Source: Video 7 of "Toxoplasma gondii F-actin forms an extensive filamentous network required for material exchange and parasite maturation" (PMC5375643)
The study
The authors express an actin-binding nanobody (chromobody, Cb) fused to a fluorescent tag in T. gondii, to film filamentous actin in living parasites while they grow inside a vacuole in human foreskin fibroblasts. They test the probe with drugs and with mutants of actin and of actin regulators.

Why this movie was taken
It is one of a pair in a conditional mutant for actin depolymerising factor (ADF; called adf cKO in the caption, adf cKD in the text). Here the parasites were grown with anhydrotetracycline (ATc), which depletes ADF (96 h in the matching figure); the companion movie shows the same line without ATc. Single panel, one greyscale channel: Cb-Emerald, which labels F-actin; unbound probe can also give diffuse cytosolic signal. The printed clock runs from 0 to 240 s over 241 frames, about 1 s per frame; the caption's "5 fps" does not match this and may be playback speed. Scale bar 5 µm.

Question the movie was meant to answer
When ADF is depleted, where is the chromobody signal in the parasites, and does it change over time?

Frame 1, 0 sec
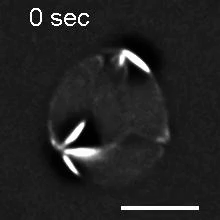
Toxoplasma tachyzoites divide inside a parasitophorous vacuole in the host fibroblast. In normal parasites, other work shows that actin filaments treadmill rapidly and build dynamic cytosolic networks plus tubular, F-actin-containing connections that link siblings through the residual body near their basal ends. Apicomplexan ADF mainly holds actin monomers out of filaments; its severing activity is very weak (PMC10902351). Depleting it should free monomer for assembly, so this movie tests whether filaments then accumulate, where they do so, and whether they still remodel.

At the start, the F-actin probe is already strongly concentrated in a few thick, tapered bodies, the larger ones about 1.5–2.3 µm long, probably bundles of filaments. Three fan out from one point at the edge of the parasite group, and a large and a short one meet at another, as if neighbouring parasites each hold a bundle at closely apposed ends. These sites are probably parasite poles, but without a polarity marker apical and basal cannot be told apart. A weaker accumulation sits at another corner, while faint signal traces the parasite peripheries and fills the cytosol, where unbound probe may contribute. No extensive intravacuolar network is evident in this plane. The dark halos beside the bundles are probably from image processing, not local loss of actin. Whether the bundles turn over cannot be judged yet.

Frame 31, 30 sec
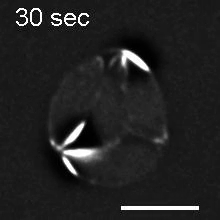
The F-actin accumulations hold their form for these 30 s, as expected if filaments persist when ADF is scarce. All three bundles of the fan keep their length, angle and shared point of convergence, and so does the large bundle at the opposite end of the group. None visibly grows, shortens, splits or travels. Stable outlines do not rule out subunit exchange, because the bundles are too bright to show internal changes and only bleaching or a similar test would reveal turnover.

Only the weaker structures vary. The short bundle beside the large one pivots slightly, and a thin strand next to it becomes easier to separate. Faint signal along the borders between parasites, including the tail beyond the middle bundle of the fan, shifts in and out of clarity. This may be residual dynamic actin at the periphery, but small movements of parasites or focus could explain it equally well. No connecting network forms between parasites in this plane.

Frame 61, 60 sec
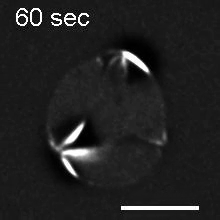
ADF-depleted parasites still keep their F-actin locked at the same sites after a full minute. The three fan bundles and the large opposite bundle hold their positions and angles, and no new bundle appears. Normal actin filaments in these cells turn over quickly, so this persistence fits assembly sustained by monomers that ADF no longer sequesters, slower filament loss, or both; subunit exchange within the bundles remains untested.

The weaker signal declines. The tail beyond the middle fan bundle fades into the cytosol, and that bundle's saturated core draws back slightly at its outer end. The short bundle beside the large one loses signal most abruptly, falling by roughly a third between about 50 and 60 s. Filament loss could do this, but the bright bundles also look slightly slimmer and the borders between parasites fainter, so bleaching or a small focus shift is at least as likely. The weak accumulation at the far corner, where two parasites meet, stays in place as a V along their edges, so this minor pool is also anchored there.

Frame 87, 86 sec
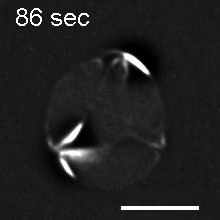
F-actin in the ADF-depleted parasites stays in the same few bundles at the parasite ends. The large bundle keeps its full length and the fan keeps its shared point of convergence, with only shifts of about 0.1 µm, which could come from parasites settling against one another. The bundles therefore appear carried with the cells rather than remodelled.

The middle fan bundle does change gradually: its brightest core shortens from the end farthest from the junction, leaving a broad, soft haze there. Filaments might be loosening or depolymerising at that end, but the haze suggests that it is tilting out of focus. A plane or cell shift also fits the fainter signal: the border leading to the V becomes easier to follow although the V itself is no brighter, and the thin arcs that already outlined rounded parasite ends beside the large bundle brighten. That recovery means bleaching alone cannot explain the earlier fading. These arcs could be cortical F-actin or the edge of cytosolic probe; no filaments visibly extend from them.

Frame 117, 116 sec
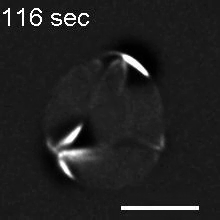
The ADF-depleted parasites keep most of their F-actin in the same long-lived bundles, while a much weaker pool beside them changes within seconds. The large bundle and the outlines of the two outer fan bundles hold their length. The brightest cores of those two fan bundles nevertheless begin to draw in, mostly on the side facing the junction, so their probe signal is starting to fall there.

The short bundle beside the large one loses about another third of its signal. Near the same end, the faint arcs now continue as two strands, about 2 µm long, diverging along what are probably the sides of one tapered parasite. They lengthen, blur and sharpen repeatedly rather than growing steadily. Residual short filaments at the cortex could do this, showing that low ADF does not freeze all actin, but probe at a parasite border drifting through focus would look similar. The steady bundle nearby argues against a large focus shift, though its saturation could mask a small one.

The middle fan bundle loses nearly all of its saturated core by about 97 s, and its haze resolves into two diverging streaks. It may contain several loosely packed bundles, or be splaying or tilting; the border leading to the V fades too, so focus remains possible.

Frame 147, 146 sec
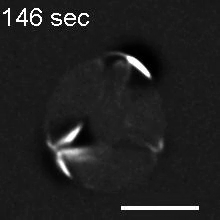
The ADF-depleted parasites still hold their F-actin at the same sites at 146 s, but they no longer show a distinct short bundle beside the large one. Its signal falls by roughly half over these 30 s, to the level of the faint strands, so this accumulation is either lost or out of the plane. The large bundle slides about 0.2 µm along the curved edge of the group, keeping nearly its full length and its angle. The lowest fan bundle and the V shift slightly too, in directions that fit a small rotation or settling of the whole group. The filaments are therefore probably carried passively with the parasites.

A thin arc remains continuous with the large bundle's inner end and follows a rounded parasite edge, so this F-actin may lie against the cortex. The two strands beneath it fade and partly return without extending outward, giving no sign of net growth. The V softens into a rounded hook at the same corner, perhaps as the parasite end there changes tilt.

The middle fan bundle dims further while its outline stays splayed, and the upper fan bundle's bright core continues to contract. Slow filament loss is possible, but tilt, focus or bleaching could also explain it.

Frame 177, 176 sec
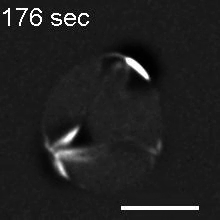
The F-actin of the ADF-depleted parasites stays at the same ends, now for almost three minutes, while the whole group drifts. The large bundle, the fan, the V and the group's outer edge all move about 0.15 µm in roughly the same direction. This shared shift indicates passive transport with the parasites or stage drift, not bundles moving on their own.

The middle fan bundle separates more clearly into two streaks, so it probably contains at least two bundles, perhaps in neighbouring parasites or along opposite sides of one. The upper streak points toward a faint arc, which curves to the V along what is probably a border between parasites. The two outer fan bundles lose brightness: the lower one drops out of saturation and the upper one keeps only a short saturated core. A uniform loss of signal would shrink the saturated core of a tapered bundle in this way, so the contraction alone does not show disassembly from the ends. The V dims slightly too, which suits bleaching or a slow focus change shared by several sites, although slow filament loss could contribute. The strands beneath the large bundle flicker without net extension.

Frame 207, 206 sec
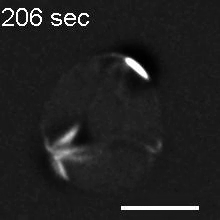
The ADF-depleted parasites keep the large bundle and the fan in place past 200 s, but the fan's signal now weakens while its general form stays. The upper bundle loses the last of its saturated core at about 180 s and then dims along its length, keeping its pointed tip; the lower one dims in the same way and swings by only a few degrees. Both also become broader and softer-edged as they dim. Bleaching would lower the signal without widening the bundles, and disassembly from the ends should shorten them, so a slow tilt or focus change probably contributes; bundle loosening, filament loss along the length, or probe unbinding remains possible. The large bundle still looks undimmed, but its signal is saturated and could hide a loss.

The middle bundle's two streaks stay distinct and spread slightly from the shared junction, which supports several bundles rather than one. The group's drift has largely stopped. The border arc and the strands beneath the large bundle come and go without net growth, and the V persists as a rounded hook, so no new F-actin site or connection between parasites appears.

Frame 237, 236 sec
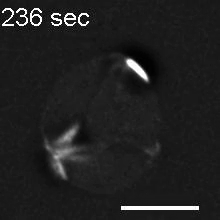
The ADF-depleted parasites end the movie with their main F-actin bundles at the same parasite ends, so these accumulations outlast nearly four minutes. This fits actin that stays assembled once too little ADF remains to sequester monomers, although subunit exchange remains untested. In the companion movie without ATc, F-actin instead lines the cells as a meshwork that rearranges within seconds, which links the loss of visible remodelling to ADF depletion; a bright accumulation also persists there where parasites converge, so persistence at such a site is not by itself unusual.

The fan keeps its junction while the upper bundle's peak signal falls by about a quarter and its width grows by nearly a fifth, to about 0.5 µm. Much of the dimming is therefore signal spreading out, as tilt, defocus or loosening of the bundle would produce, with bleaching or filament loss possible besides. The large bundle stays saturated and is about 1.9 µm long, with slightly softer edges, so a small focus change probably reaches it too. It turns slightly with a shift of about 0.1 µm, probably as its parasite settles.

The thin arc at its inner end loses about half its contrast, and the border leading to the V flickers, but neither extends, and no F-actin connection forms between parasites in this plane.

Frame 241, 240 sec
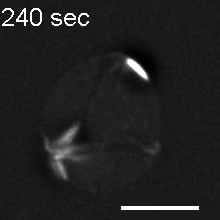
The ADF-depleted parasites do not visibly change their F-actin in these last four seconds: the large bundle, the fan and the V keep their places, lengths and angles. The arc at the large bundle's inner end stays faint along the parasite edge, and the border leading to the V varies no more than it does from second to second, so neither shows a recovery or a further loss.

Over the full 240 s, most of the bright F-actin signal therefore sits in a few bundles at parasite ends, probably poles, which drift with the cells and partly dim but do not relocate or spread into a network in this plane. Monomer freed by ADF loss probably keeps these filaments supplied, perhaps with slower disassembly as well, but whether subunits still exchange within the bundles remains unknown.

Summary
Actin filaments in *Toxoplasma* normally turn over quickly, and apicomplexan ADF limits them mainly by sequestering monomers, with very weak severing (PMC10902351). In these ADF-depleted parasites, F-actin is already concentrated at 0 s in thick, tapered bundles at cell ends, probably poles: three fan out from one junction, and a large and a short one meet across the group. A weak pool lies at another corner. The large bundle and the fan stay at the same sites to 240 s, drifting by about 0.5 µm with the parasites. The large bundle shortens slightly, from about 2.2 to 1.9 µm. The signal is less constant. The middle fan bundle loses nearly all of its saturated core by about 97 s and resolves into streaks; the outer two leave saturation by about 180 s, then dim while broadening. The short bundle fades from about 50 s and is no longer distinct at 146 s. Faint peripheral arcs fluctuate without net growth, and no network between parasites appears in this plane.

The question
The movie answers this partly. Location is fairly clear: at least half of the chromobody signal above background at 0 s sits in a few bundles at parasite ends, with weak signal at the periphery and in the cytosol (0, 60 and 240 s). Apical and basal ends cannot be distinguished. No accumulation is evident inside the cells, which fits the reported loss of the juxtanuclear actin centre in ADF mutants (PMC6785269), although nuclei are not marked here. Over time the main sites stay fixed, with no new site or visible remodelling into a network, but the fan dims markedly (0 against 206 and 240 s) and the short bundle is lost from view (0, 60 and 146 s). The late broadening of the fan points to tilt, focus or bundle loosening as part of the dimming; bleaching and filament loss cannot be excluded, and saturation could hide a change in the large bundle. The companion movie without ATc shows a peripheral and cytosolic F-actin meshwork that rearranges within seconds, so the few static bundles are associated with ADF depletion. A bright accumulation where parasites converge persists there too, so persistence at one site is not specific to depletion. Subunit turnover is untested, and each condition is one vacuole.

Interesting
1. The short bundle disappears from view while its large neighbour persists. Some bundles may be less stable, perhaps because residual ADF or local monomer supply differs between parasites. Confidence is low, since tilt, bleaching and saturation could explain it. Unsaturated z-stacks with photobleaching of individual bundles would test it.

2. Three bundles converge at one junction between parasites. Filaments may be nucleated or anchored at apposed poles; formin 3 sits at the basal pole and residual body in other work (PMC6372287), which makes a basal junction a reasonable guess. The convergence is clear, but its cause is not. Co-imaging polarity markers, tagged formins and parasite membranes would show whose ends meet, and electron microscopy could show whether filaments cross between cells.

3. A thin arc joins the large bundle's inner end, follows a rounded parasite edge at 146 s and loses about half its contrast between 220 and 236 s. Bundles may be continuous with cortical actin beneath the membrane. Confidence is low to moderate, because probe at the cell edge could look similar and focus could cause the fading. Super-resolution imaging with a membrane marker and a brief actin-depolymerising treatment would test it.

